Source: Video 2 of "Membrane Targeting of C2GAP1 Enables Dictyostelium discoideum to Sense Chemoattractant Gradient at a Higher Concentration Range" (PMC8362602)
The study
The authors ask what governs where C2GAP1, a protein that switches off the small GTPase Ras, sits in the cell, and what this does for chemotaxis towards cAMP. They combine live confocal imaging, binding assays and chemotaxis assays.

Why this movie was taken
It compares two GFP-tagged forms of C2GAP1 in live, differentiated Dictyostelium cells: wild-type (left) and R616A, a mutant made to lack GAP activity (right). The strain carrying each construct is not stated for this movie. Green is the GFP-tagged protein. Red is Alexa 594, a dye mixed with the cAMP to show when the stimulus arrives; it does not label a cell structure. cAMP (10 µM according to the matching figure) is applied uniformly, added at time 0. Each panel has its own clock in minutes, running from 0 to 1.335 (left) and 1.246 (right); 20 frames, about 4 s apart. Scale bars 5 µm.

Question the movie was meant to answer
Where is each form of the protein in the cell before and after uniform cAMP, does this change over time, and do the two forms behave alike or differently?

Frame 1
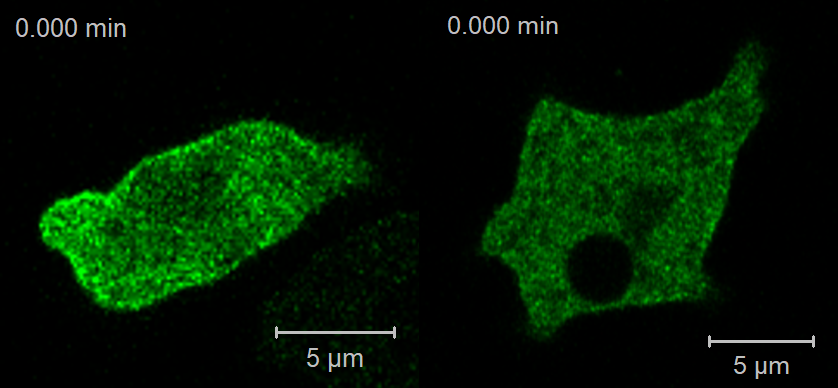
These differentiated Dictyostelium cells are equipped to follow cAMP. From other work, cAMP binds the receptor cAR1, which acts through a heterotrimeric G protein to load Ras with GTP at the plasma membrane. Active Ras drives PI3K and actin assembly, and RasGAPs such as C2GAP1 shut it off by speeding GTP hydrolysis, so the response adapts. To reach membrane-bound Ras, C2GAP1 has to leave the cytosol. Uniform cAMP removes directional information, so the experiment tests when each form reaches the membrane and how long it stays. R616A, which should bind without switching Ras off, tests whether GAP activity shapes that timing.

Both cells appear unstimulated, since no Alexa 594 is visible around them. Wild-type C2GAP1 fills the cytosol but is also modestly enriched along parts of the cortex, most clearly around the blunt protrusion and its adjoining edges. That could reflect basal Ras activity at a spontaneous front, although thin, ruffled edges can exaggerate it. R616A is more evenly cytosolic, with little rim, and is excluded from a large round vacuole, perhaps a contractile vacuole or macropinosome; a fainter dim patch is probably the nucleus. With one cell each, and possibly different expression levels, this resting difference is only suggestive.

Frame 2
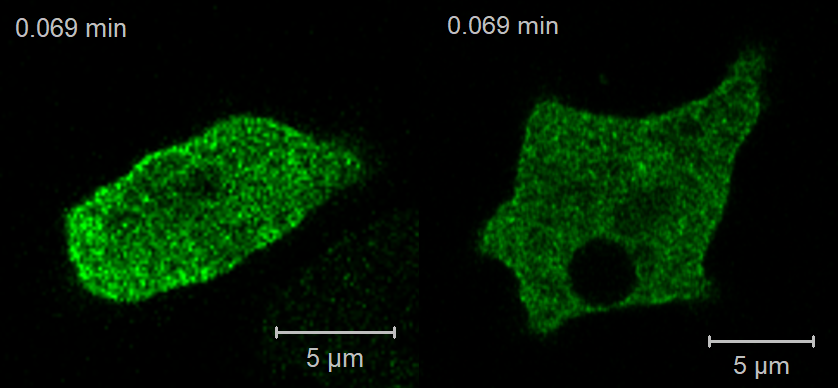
The wild-type cell withdraws its blunt protrusion within about 4 s, and that end becomes a broad, flattened edge. C2GAP1 remains throughout the cytosol, with patchy enrichment under the retracted edge and along the adjoining sides, and the rest of the cortex gains no continuous rim. The protein therefore seems to have moved with the remodelling cortex rather than being newly recruited. Uniform cAMP can make Dictyostelium cells round up, but here no Alexa 594 is detectable around either cell, so this is more likely ordinary turnover of a spontaneous protrusion, as its actin support is lost and cortical tension pulls it in.

R616A remains essentially cytosolic, and its cell keeps its corners and large vacuole, with only slight shifts at the edges. In other work, Ras is activated within seconds of cAMP reaching the receptors, so the lack of clear translocation in both cells suggests that the stimulus has not yet arrived, and these frames still report the resting state.

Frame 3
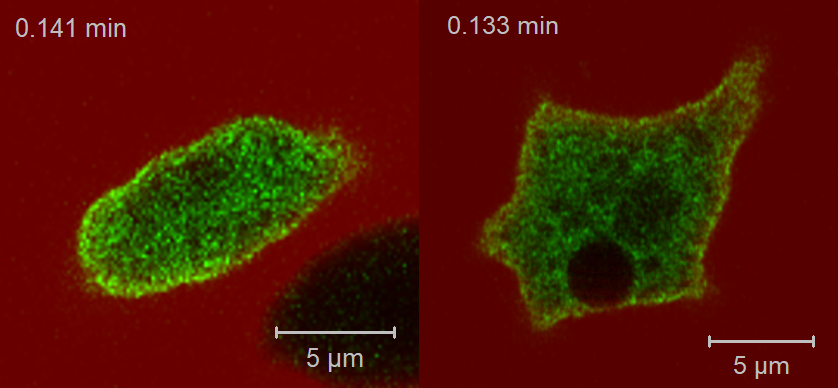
The cAMP has now reached both cells: Alexa 594 fills the medium, so the receptors all around each surface are exposed at once. This supports the earlier reading that the first two frames showed resting cells, and puts arrival within the last 4 s or so.

Neither form has clearly moved yet. Wild-type C2GAP1 keeps its resting balance, about 1.3 times brighter at the edge than in the cytosol and strongest at the blunt end, although the whole cell looks slightly dimmer. R616A's edge is at most marginally raised, to about 1.4 times its cytosol from 1.25 to 1.3 at rest. Dye overlapping the thin margins makes both cells look more sharply outlined than the GFP alone does. The cells therefore seem to be in the short lag in which cAR1 and its G protein have probably begun to signal but membrane docking sites have not yet drawn much C2GAP1 from the cytosol.

Neither cell has changed shape much, so no large actin response has started either. The mutant's vacuole remains nearly dye-free, so medium has not yet entered it.

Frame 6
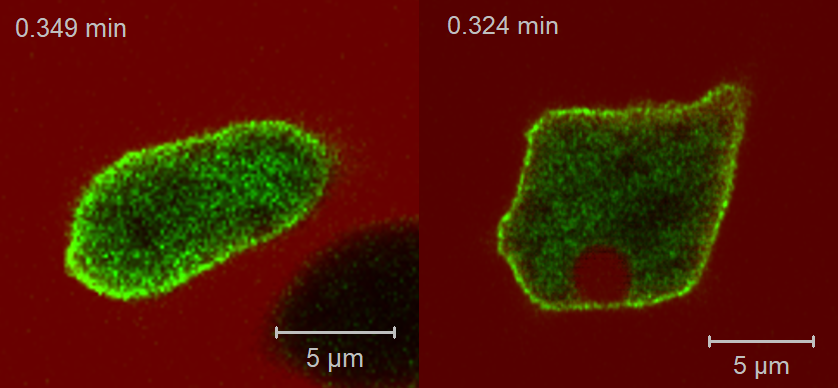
Over about 12 s, both forms of C2GAP1 build up at the plasma membrane while cytosolic signal falls, confirming real recruitment from the soluble pool. The wild-type rim is about halfway up 4 s after the dye is first seen and reaches roughly 1.9 times the cytosol by 0.280 min, while substantial protein stays soluble. R616A lags by a few seconds, then forms a sharp line around almost the whole cell, about 2.6 times its visibly depleted cytosol at 0.324 min. Recruitment therefore does not need GAP activity and, in this cell, is if anything stronger without it. In other work the C2 domain binds membrane phospholipids and activated Gα2 binds C2GAP1 (PMC13163001), while C2GAP1 binds active and inactive Ras similarly (PMC9630474). Lipids and Gα2 are thus likelier docking sites than Ras-GTP alone.

The mutant cell pulls in its corners and shortens its long protrusion, while the wild-type cell absorbs a brief bulge. This fits the "cringe" known after uniform cAMP, probably driven by global actin and myosin reorganisation.

Dye fills the mutant's vacuole within 4 s, so it probably connects to the medium, perhaps as an unsealed macropinosome or a gap beneath the cell. It gains no clear R616A rim.

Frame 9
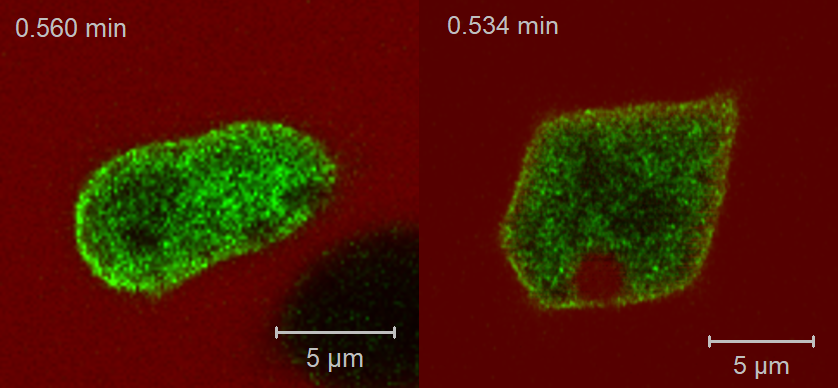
Both forms of C2GAP1 have now largely left the membrane, about 25 s after cAMP arrived and on much the same schedule. Each rim has lost half its gain by about 0.40 min, and by now the edge is only about 1.3 times as bright as the cytosol, close to each cell's resting value. R616A has fallen further because it peaked higher, and its cytosol regains roughly a quarter in brightness, which bleaching could not produce. Wild-type refills the cytosol, making a dim region, probably the nucleus, stand out near the blunt end, where its residual edge signal is strongest, as it was before cAMP.

The dye around the mutant cell shows no fall, so release reflects adaptation rather than loss of the stimulus. Release does not require the protein's own GAP activity. Other RasGAPs may lower Ras-GTP; in other work DdNF1 is proposed to end the first Ras pulse, and receptor-triggered calcium limits C2GAP1's stay at the membrane (PMC9630474). Either could act here, as could endogenous C2GAP1 if present.

The mutant cell smooths its side and keeps one pointed corner, while the wild-type cell narrows at its waist, so cortical remodelling continues. The mutant's vacuole shrinks from about 2.7 to 2.2 µm but stays filled with dye.

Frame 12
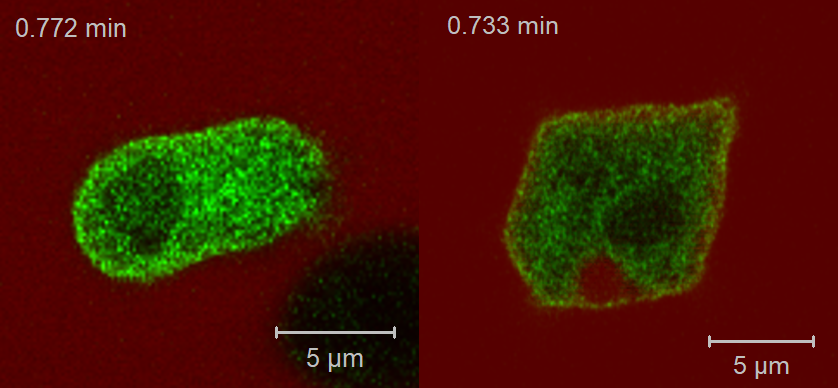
Both forms of C2GAP1 finish leaving the membrane and now sit mainly in the cytosol, so the first response has ended in both cells. Over about 13 s the wild-type rim fades further, even around the blunt end, to about 1.2 times the cytosol, slightly below its resting level. The protein fills the cytosol so evenly that the probable nucleus stands out as a round exclusion. R616A is also back at its resting ratio of roughly 1.25, with its cytosol refilled. The thin line that still seems to surround the mutant is mostly dye overlapping the cell margin, because the GFP alone shows little more edge than before cAMP. Nothing here indicates that lack of GAP activity holds R616A at the membrane. This agrees with other work in which C2GAP1's membrane targeting is independent of Ras state and of its own GAP activity (PMC9630474).

The wild-type cell fills out its waist, and its far end becomes ragged with faint C2GAP1 signal beyond it, perhaps new thin protrusions. The mutant barely changes shape. Its dye-filled vacuole stays about 2 µm across and gains a narrow extension along the cell edge, and a probable nucleus sharpens beside it, perhaps by drifting into focus.

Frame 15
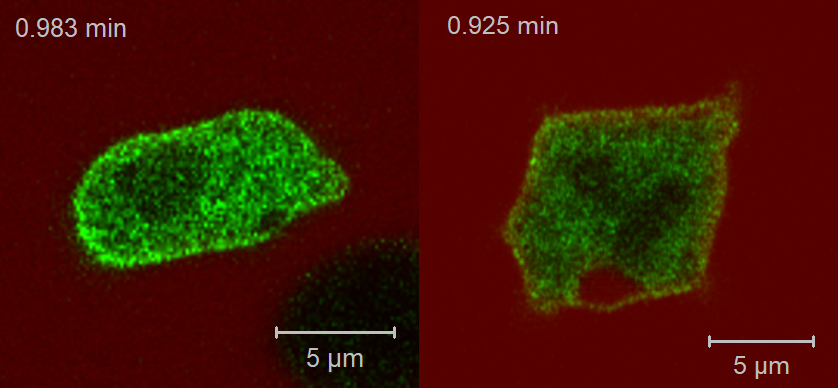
C2GAP1 modestly re-accumulates at the wild-type membrane as the cell enters a protrusive phase, so its return to the cytosol was not final. The edge rises from about 1.15 to 1.3 times the cytosol by 0.913 min, roughly the resting level and far below the first peak. In the next 4 s the ragged far end consolidates into a distinct lobe, so the faint material there was probably an early or out-of-focus protrusion. C2GAP1 enters the lobe, but rim signal strengthens mainly along the long sides and around the blunt end, so this is not simply recruitment to a new front. In other work, uniform 10 µM cAMP gives a first C2GAP1 peak at 10 to 15 s and, after dissociation, a second, sustained membrane phase (PMC13163001). This small rise could be its start, though a focus shift could also sharpen the rim.

R616A shows no such return. Its edge drops further, to about 1.1 times the cytosol, slightly below rest, which now separates it from wild-type in the direction opposite to prolonged docking. Its cell draws out thin corners, which could soften the edge, and the vacuole broadens behind a thin strip of cell margin.

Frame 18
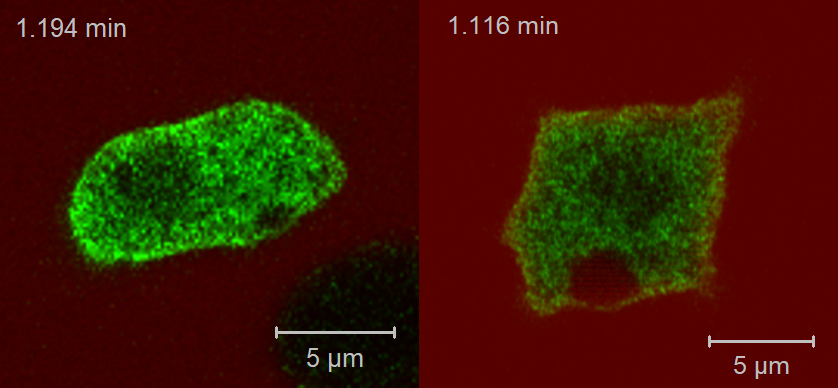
The wild-type cell broadens its new lobe into the body over about 13 s, filling the notch beside it into one wedge-shaped end, probably through actin-driven spreading. C2GAP1 enters this end without a strong rim there. Its membrane signal instead gathers briefly around the blunt end, then mostly blends back into the cytosol, leaving patches at that end's lower corner and along the sides. The second accumulation is therefore weak, local and fluctuating, unlike the first global response. Local Ras or lipid activity could produce it, but a shallow change in focus could too.

R616A remains cytosolic, with its edge scarcely brighter than its interior and no second recruitment visible. The fuzzy band at its margin is mostly dye overlapping the thin cell edge rather than docked protein. The mutant cell holds its angular shape. Its vacuole rounds and enlarges while its dye dims, perhaps because it has closed and is taking in dye-free fluid, or because cytoplasm is moving into the optical section.

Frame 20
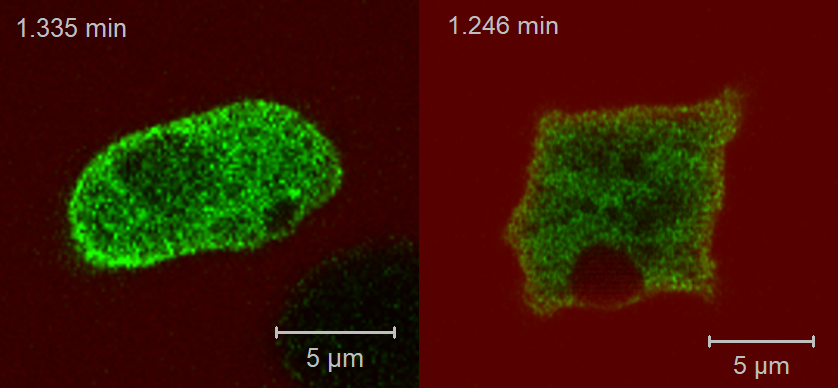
Both cells end the movie adapted to a stimulus that is still present, with C2GAP1 mainly cytosolic in each. Wild-type keeps patches at the blunt end's lower corner and along its sides, and in the last 4 s its edge strengthens again to about 1.35 times the cytosol, near its resting level. The wedge-shaped end still has little rim. Some local membrane binding therefore seems to persist or return, which would fit a second phase at lingering or renewed G-protein, lipid or Ras signals, though a focus change could contribute. A small GFP-poor compartment near the wedge-shaped end becomes rounder, perhaps a filling contractile vacuole.

R616A's edge is barely brighter than its cytosol, at about 1.1 times, and below where it started. Its interior turns patchy. The mutant's vacuole enlarges into a sharp-edged dome, its dye still dimmer than the medium.

Both forms were thus recruited and released without needing their own GAP activity. R616A is not held longer; the only late difference is the weak wild-type return, and one cell of each form cannot establish it.

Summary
In this pathway, known from other work, cAMP acts through cAR1 and G proteins to activate Ras at the plasma membrane. C2GAP1 moves there and restrains Ras.

Before the stimulus (0 to 0.069 min), wild-type C2GAP1 is cytosolic with modest cortical enrichment, while R616A is almost uniformly cytosolic. cAMP arrives by 0.141/0.133 min, when neither form has clearly moved. About 4 s later both begin to line the membrane, and they peak at about 0.280 to 0.349 min: wild-type at roughly 1.9 times its cytosol, R616A slightly later but at about 2.6 times. As the cells draw in their protrusions, consistent with a cringe response, both rims lose half their gain by about 0.40 min and are near resting level by 0.560/0.534 min.

Wild-type dips slightly below rest (0.772 to 0.843 min), then regains a weak rim from 0.913 min and ends at 1.335 min near its resting level. R616A stays cytosolic and ends with less edge signal than it started with (1.246 min). Adaptation of the docking signals probably explains the release. In other work, calcium limits the membrane stay of C2GAP1 (PMC9630474). The movie reports only C2GAP1 position, so Ras activity is inferred.

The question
Both forms are mainly cytosolic before cAMP, move to the membrane within seconds of its arrival, and return to the cytosol by 0.560/0.534 min. In this pair of cells neither recruitment nor release needs the protein's own GAP activity, in line with other work in which C2GAP1 targeting is independent of Ras state and GAP activity (PMC9630474). R616A's first peak is higher relative to its cytosol, but it is not held longer; the thin line that lingers around it in the merged image is mainly dye at the cell margin. The forms differ later, because only wild-type shows a weak return. There is one cell per form, and expression and strain may differ. The stimulus may also differ: dye around the wild-type cell seems to decline from about 0.28 min, near its recruitment peak, whereas around the mutant it appears steady. R616A's release therefore reflects adaptation; for wild-type, 10 µM probably remained saturating.

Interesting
First, wild-type C2GAP1 weakly re-accumulates along the sides and blunt end rather than in the new lobe (0.913 to 1.335 min), while R616A does not. Other work describes a second, sustained membrane phase after uniform 10 µM cAMP (PMC13163001). R616A may lack it, or its different morphology and focus may hide it. Confidence is low to moderate; longer recordings of many cells, with Ras-GTP, PIP3 and actin reporters in several planes, would test it.

Second, dye enters the mutant cell's vacuole within 4 s of cAMP arrival (absent at 0.133, present by 0.197 min). The vacuole shrinks to about 2 µm, then enlarges as its dye dims. It could be an unsealed macropinosome that later closes and takes in fluid, or a gap beneath the cell. Dye entry is clear, but its cause is not; z-stacks with a membrane marker, and counts in both strains, would distinguish these.

Third, wild-type C2GAP1 marks the resting cortex more than R616A does, mainly at the blunt end. GAP activity, expression level or a spontaneous front could explain this. Confidence is low; matched expression in C2GAP1-null cells, with a membrane marker and latrunculin to remove actin-driven protrusions, would test it.

